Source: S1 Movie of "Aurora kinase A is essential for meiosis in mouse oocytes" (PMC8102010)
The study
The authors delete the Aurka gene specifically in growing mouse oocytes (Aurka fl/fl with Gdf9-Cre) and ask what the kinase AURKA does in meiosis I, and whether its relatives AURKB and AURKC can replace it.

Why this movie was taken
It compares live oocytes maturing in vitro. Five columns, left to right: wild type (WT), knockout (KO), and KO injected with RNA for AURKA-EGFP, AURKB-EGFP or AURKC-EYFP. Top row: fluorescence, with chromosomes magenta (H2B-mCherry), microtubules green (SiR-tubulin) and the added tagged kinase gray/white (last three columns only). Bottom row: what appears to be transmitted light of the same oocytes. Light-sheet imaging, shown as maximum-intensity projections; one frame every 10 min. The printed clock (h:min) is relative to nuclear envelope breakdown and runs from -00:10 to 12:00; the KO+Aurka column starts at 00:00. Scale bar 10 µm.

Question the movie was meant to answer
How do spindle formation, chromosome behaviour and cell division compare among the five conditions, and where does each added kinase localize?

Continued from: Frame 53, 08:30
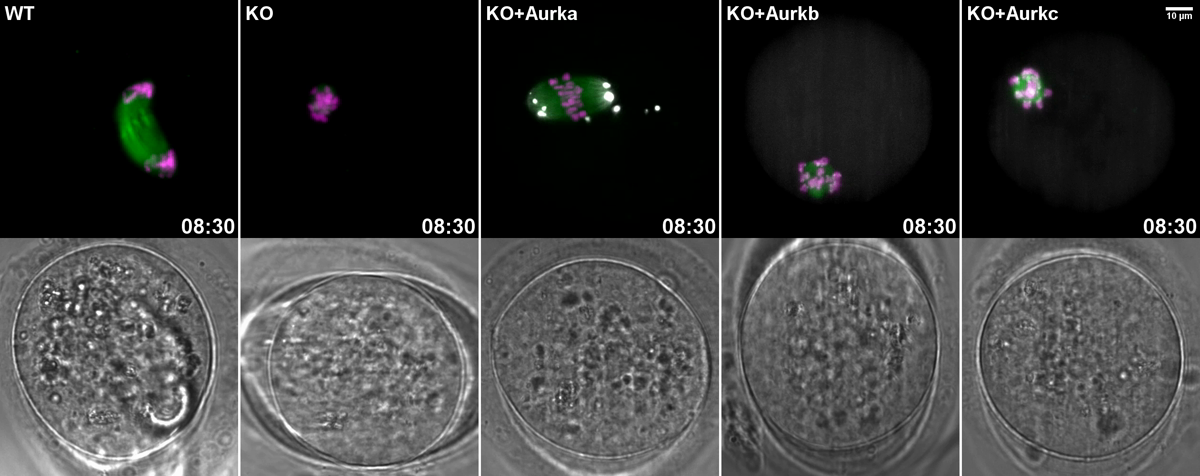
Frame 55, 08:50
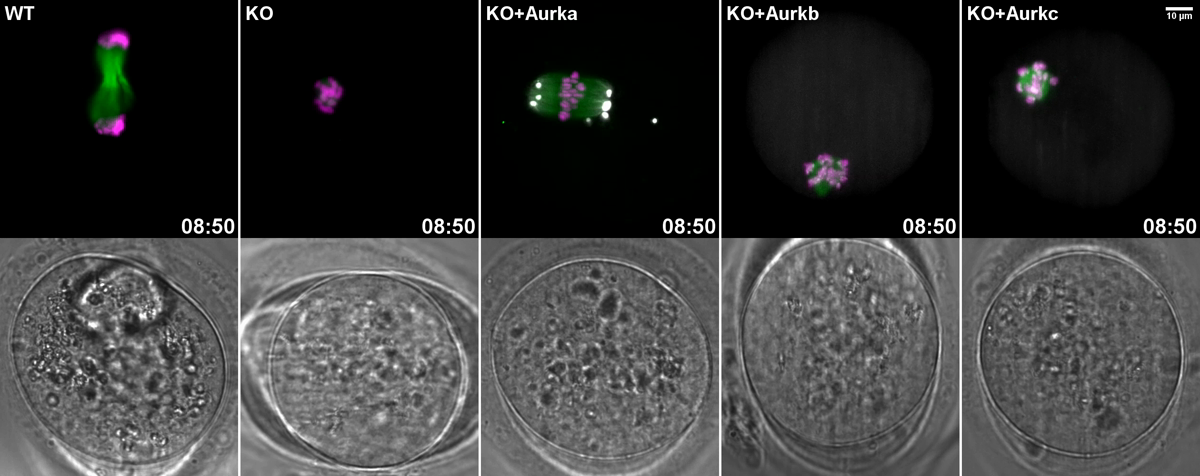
The WT oocyte is now pinching off a polar body. Its homolog sets move only slightly farther apart, to about 31 µm, as the bent spindle straightens and swings to point at the cortex. By 08:50 its central spindle narrows to a waist nearer the outer set, and a rounded compartment encloses that set. This is what an actomyosin ring squeezing midzone microtubules into a bundle would produce. Microtubules still cross the waist, so the cells have probably not separated. At 08:30 and 08:40 the bulge lay around the opposite set in projection; either that bulge was transient or the oocyte rolled, so I cannot say which set it selected.

KO+Aurka rights its plate by 08:40, so the earlier tilt was not the start of anaphase. The nearby AURKA focus now lines up with others along one pole.

KO+Aurkb tubulin protrudes from one side of its cluster without forming two poles. KO and KO+Aurkc stay compact.

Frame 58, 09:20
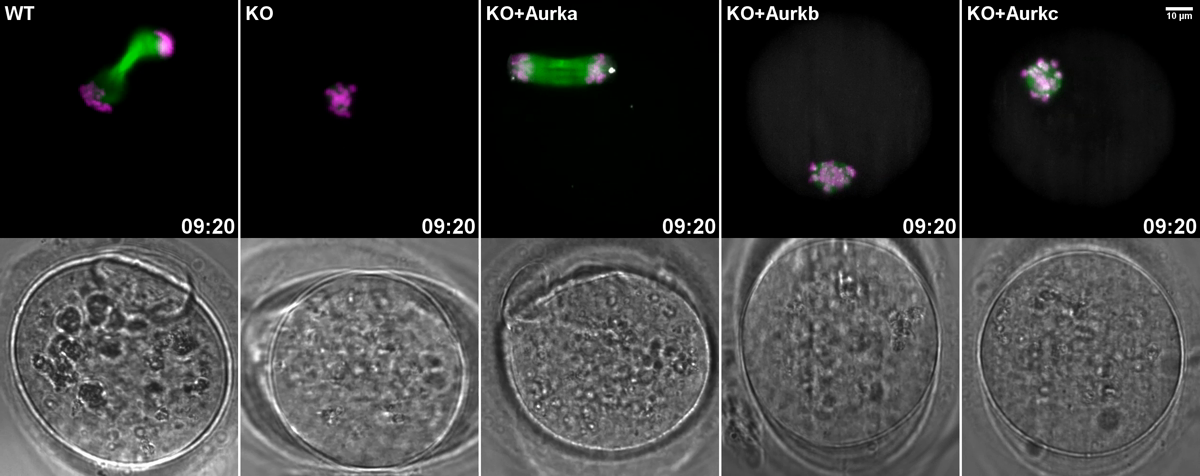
Added AURKA now carries the knockout oocyte through anaphase I, about an hour after WT. At 09:00 the KO+Aurka plate has opened into two sets some 9 µm apart. They reach about 25 µm by 09:10, then slow to about 29 µm at 09:20, while the spindle lengthens from about 31 to 40 µm, consistent with midzone microtubules sliding. It also approaches the cortex, which flattens and folds along it, probably early furrowing. Polar AURKA foci shrink, leaving one bright focus and weak diffuse signal near both chromosome sets. This could be MTOC dispersal or AURKA destruction; in other cells, APC/C-Cdh1 degrades AURKA at mitotic exit.

WT homologs stay about 32 µm apart while the midzone narrows and a flattened polar body holds the outer set, settling my earlier doubt about which set it encloses. Chromosomes kept in the oocyte spread apart; microtubules still bridge both cells.

The KO+Aurkb tubulin protrusion retracts. KO, KO+Aurkb and KO+Aurkc remain compact, without anaphase.

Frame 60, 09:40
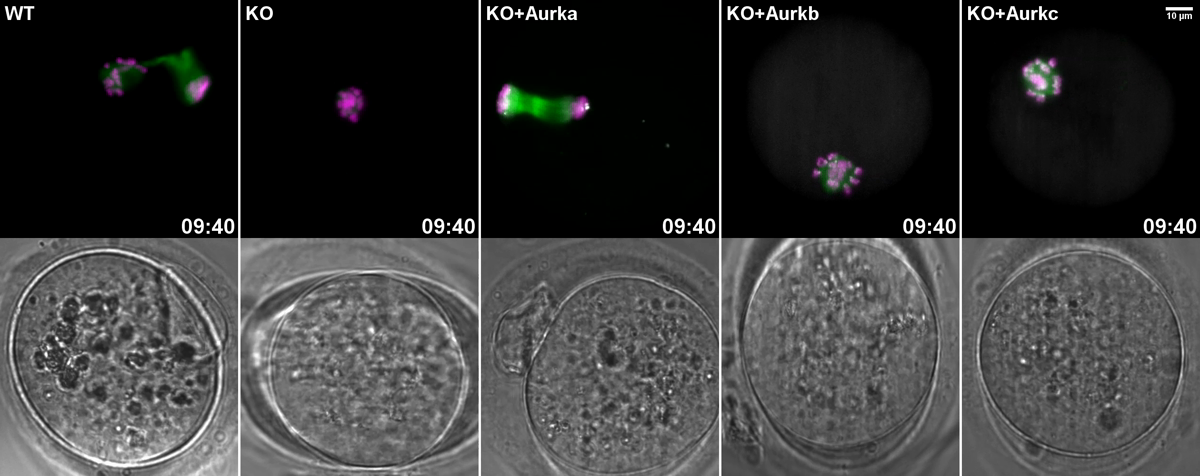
Added AURKA now supports cytokinesis as well as anaphase. The KO+Aurka homolog sets stay about 28-32 µm apart, so chromosome separation has largely ended, and each set compacts at its spindle end. Between 09:20 and 09:40 the folded cortex bulges out and becomes a distinct lobed polar body around one set, while the oocyte rounds up. At its neck the spindle narrows and midzone tubulin brightens, as expected if an actomyosin ring is bundling overlapping microtubules. Microtubules still span the neck, so abscission is not shown. The remaining AURKA focus dims at the oocyte-side pole, with weak signal beside the chromosomes, so dispersal or destruction remain possible.

The WT midzone thins to a faint, kinked bridge, consistent with late cytokinesis. Its retained chromosomes spread around a small tubulin domain, perhaps the start of a meiosis II spindle.

KO+Aurkb chromosomes spread more around their core, as in KO+Aurkc, while KO stays compact; none forms two poles or enters anaphase.

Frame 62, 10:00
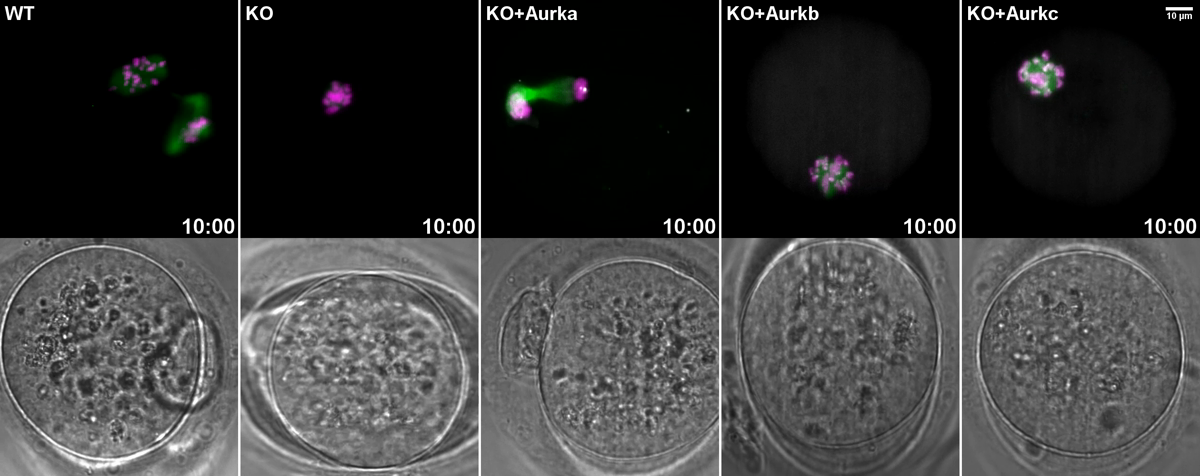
The WT oocyte is finishing cytokinesis and probably building its meiosis II spindle without an interphase. The tubulin bridge to the polar body has faded to a faint stub by 09:50 and stays broken at 10:00, fitting midzone disassembly, though membrane abscission cannot be seen. Chromosomes kept in the oocyte remain condensed and separate, spreading through a microtubule array that lengthens from roughly 16 to 23 µm. From other work, CDK1 activity quickly rises again between the two divisions, which would prevent decondensation and restart spindle assembly. Polar-body tubulin also extends on both sides of its chromosomes.

KO+Aurka follows behind: its midzone narrows toward the polar body and weakens on the oocyte side, but still links the sets, now about 25 µm apart; tilting could explain the shortening. One AURKA focus persists at the oocyte-side chromosomes and another in the cytoplasm, so any AURKA destruction is incomplete.

KO stays compact, while KO+Aurkb and KO+Aurkc chromosomes still surround rounded tubulin cores, without poles or anaphase.

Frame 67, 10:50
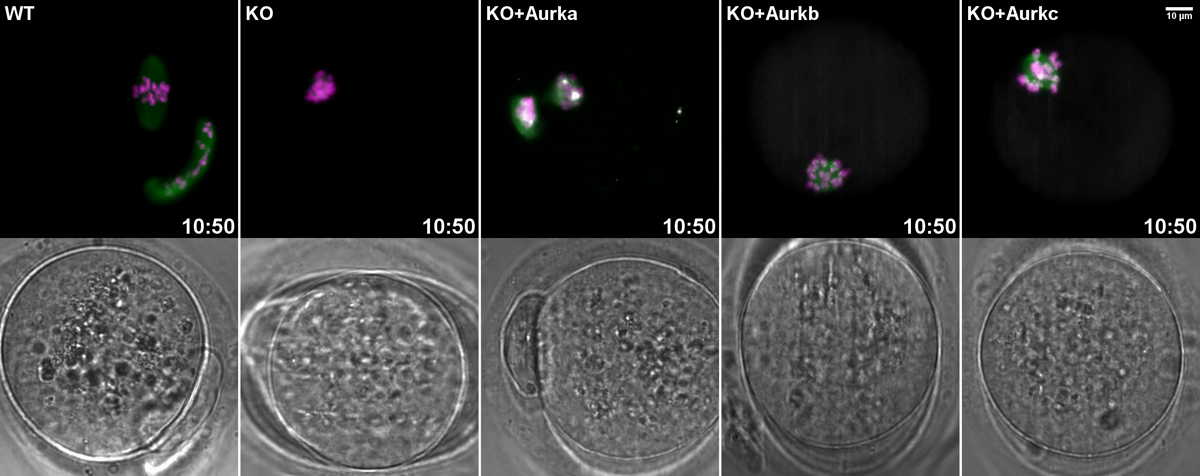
The WT oocyte has built a bipolar meiosis II spindle and aligned its chromosomes within about 50 min, confirming the start suspected at 10:00. Its array lengthens to roughly 28 µm while scattered chromosomes gather at the middle from 10:30, forming a plate by 10:40 to 10:50. Meiosis I alignment took over six hours; MTOC material already sorted to the retained pole may help. Polar-body microtubules also elongate, into a curved array probably bent by the confining membrane, but chromosomes stay strung along it, so elongation there is not matched by congression.

KO+Aurka loses its midzone bridge between 10:30 and 10:50. AURKA brightens again into several foci at the oocyte-side chromosomes, probably MTOCs gathering for meiosis II; this favours dispersal or renewed accumulation over lasting destruction. The sets lie only about 19 µm apart, perhaps through tilting.

KO stays compact. KO+Aurkb and KO+Aurkc chromosomes rearrange around rounded cores, without bipolarity, anaphase or polar bodies.

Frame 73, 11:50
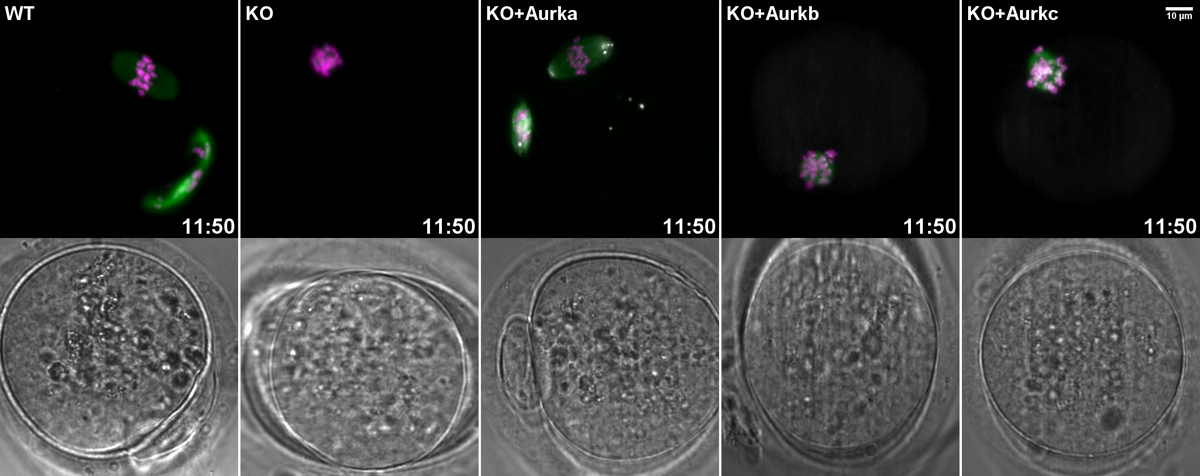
Added AURKA now supports a second round of spindle building, about an hour behind WT. In KO+Aurka, the retained oocyte array lengthens from roughly 12 to 28 µm, fastest between about 11:00 and 11:30, while AURKA foci leave the chromosomes for its ends. Several gather at one pole and a fainter cap marks the other, as expected if motors sort MTOCs. Scattered chromosomes form a midspindle plate by 11:50, supporting my meiosis II reading. Cytoplasmic AURKA foci persist, so recruitment remains incomplete. Polar-body microtubules also narrow into a spindle shape around one AURKA focus, but its chromosomes stay strung along it.

WT holds its plate on a tilting spindle of about 28 µm without anaphase II, consistent with the metaphase II arrest that Emi2 normally imposes by inhibiting APC/C. Its polar-body microtubules brighten, probably by bundling, and the chromosomes crowd among them.

KO stays compact, while KO+Aurkb and KO+Aurkc keep chromosomes around unsorted cores, still without anaphase or polar bodies.

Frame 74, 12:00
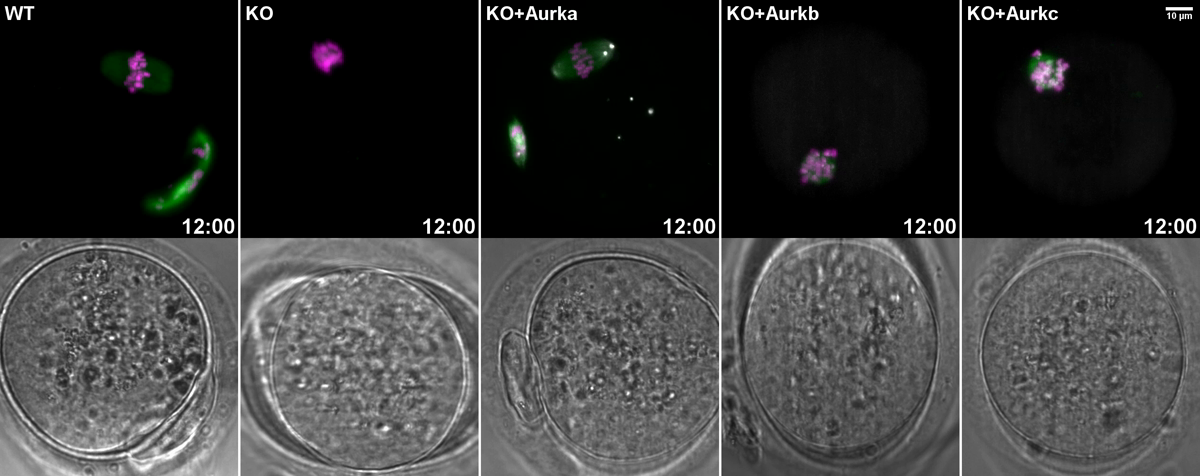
Little changes in these last ten minutes, which suggests that both oocytes containing AURKA have settled into metaphase II. The WT spindle swings slightly but keeps its length and plate without anaphase, again fitting Emi2-dependent arrest. In KO+Aurka the plate also holds, while the several AURKA foci at one pole appear as two brighter ones, probably MTOCs clustering further, although overlap in projection could look the same. Its cytoplasmic foci shift without joining the spindle.

KO ends as a compact clump with barely detectable tubulin, and KO+Aurkb and KO+Aurkc as chromosomes crowded around unsorted cores. None has divided by 12 h, though a later division cannot be excluded. In these single oocytes, only AURKA restored pole sorting, anaphase and polar body formation. The arrays with AURKB and AURKC were larger than this KO's, but another KO oocyte of the study opened its chromosomes around a similar core without an added Aurora kinase, so the kinases need not have caused that growth. In other work, oocytes left with only AURKB or only AURKC also make small spindles with few MTOC fragments (PMC11461192). Differences in expression level could contribute.

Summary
In mouse oocytes, which lack centrioles, MTOCs and chromosomes build a microtubule array that must be sorted into two poles before homologs can separate. After nuclear envelope breakdown, the WT oocyte grew a microtubule ball ringed by bivalents (00:50), absorbed a side domain (02:30), elongated (03:20-04:00) and aligned its bivalents (06:30-06:40). Anaphase I began by 08:10, a polar body followed, and a meiosis II plate formed by 10:50 and held, consistent with Emi2-dependent arrest. KO+Aurka followed the same course: AURKA foci, probably MTOCs, left the array interior for two ends as it elongated (04:40-05:00). Its plate formed at 05:50, anaphase began at 09:00, a polar body appeared by 09:40 and a second plate by 11:50. The KO made a small array and separate cytoplasmic tubulin patches, one of which joined it (01:30), but its tubulin then dwindled under crowded chromosomes. KO+Aurkb and KO+Aurkc grew late, modest cores that lengthened at most briefly (06:20-07:40). None of these three formed a lasting bipolar spindle or divided by 12:00.

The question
The movie answers clearly for these five oocytes, but only partly in general. Only WT and AURKA-rescued oocytes formed bipolar spindles (06:50), separated homologs with polar body formation (09:40) and built meiosis II spindles (12:00). KO, KO+Aurkb and KO+Aurkc stayed undivided, so AURKB and AURKC did not replace AURKA. Their larger cores cannot be credited to the added kinases, because another KO oocyte of the study grew a similar one. AURKA marked poles and cytoplasmic foci (06:50). AURKB was spread through the cytoplasm and probably also concentrated on chromosomes from 00:10, before any tubulin appeared there. AURKC probably bound chromosomes too, but tubulin overlap and display scaling leave this uncertain. Expression levels are unknown, there is one oocyte per condition, and no kinetochore or MTOC marker was used.

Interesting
1. KO+Aurka aligned its chromosomes about 40 min before WT, yet entered anaphase about 50 min later. Excess AURKA might destabilize kinetochore attachments and prolong checkpoint signalling. Confidence is low, since timing varies between oocytes. Titrate AURKA RNA, image Mad2 and securin, and inhibit Mps1.

2. The large AURKA body drifted about 40 µm away by 02:00, returned to the spindle flank at 04:50, as the array elongated, then moved to a pole by 05:10. It may deliver MTOC material that aids pole formation. Delivery is fairly certain, its role is not, and overexpression could have created it. Label pericentrin or Cep192, ablate the body, and inhibit dynein.

3. Polar-body microtubules elongated in both dividing oocytes while their chromosomes stayed strung along them, although the retained sets aligned. Small volume or uneven inheritance of spindle regulators could uncouple elongation from congression. The pattern is fairly clear, the cause speculative. Image kinetochores and CDK1 activity in polar bodies, and enlarge them by altering spindle position.

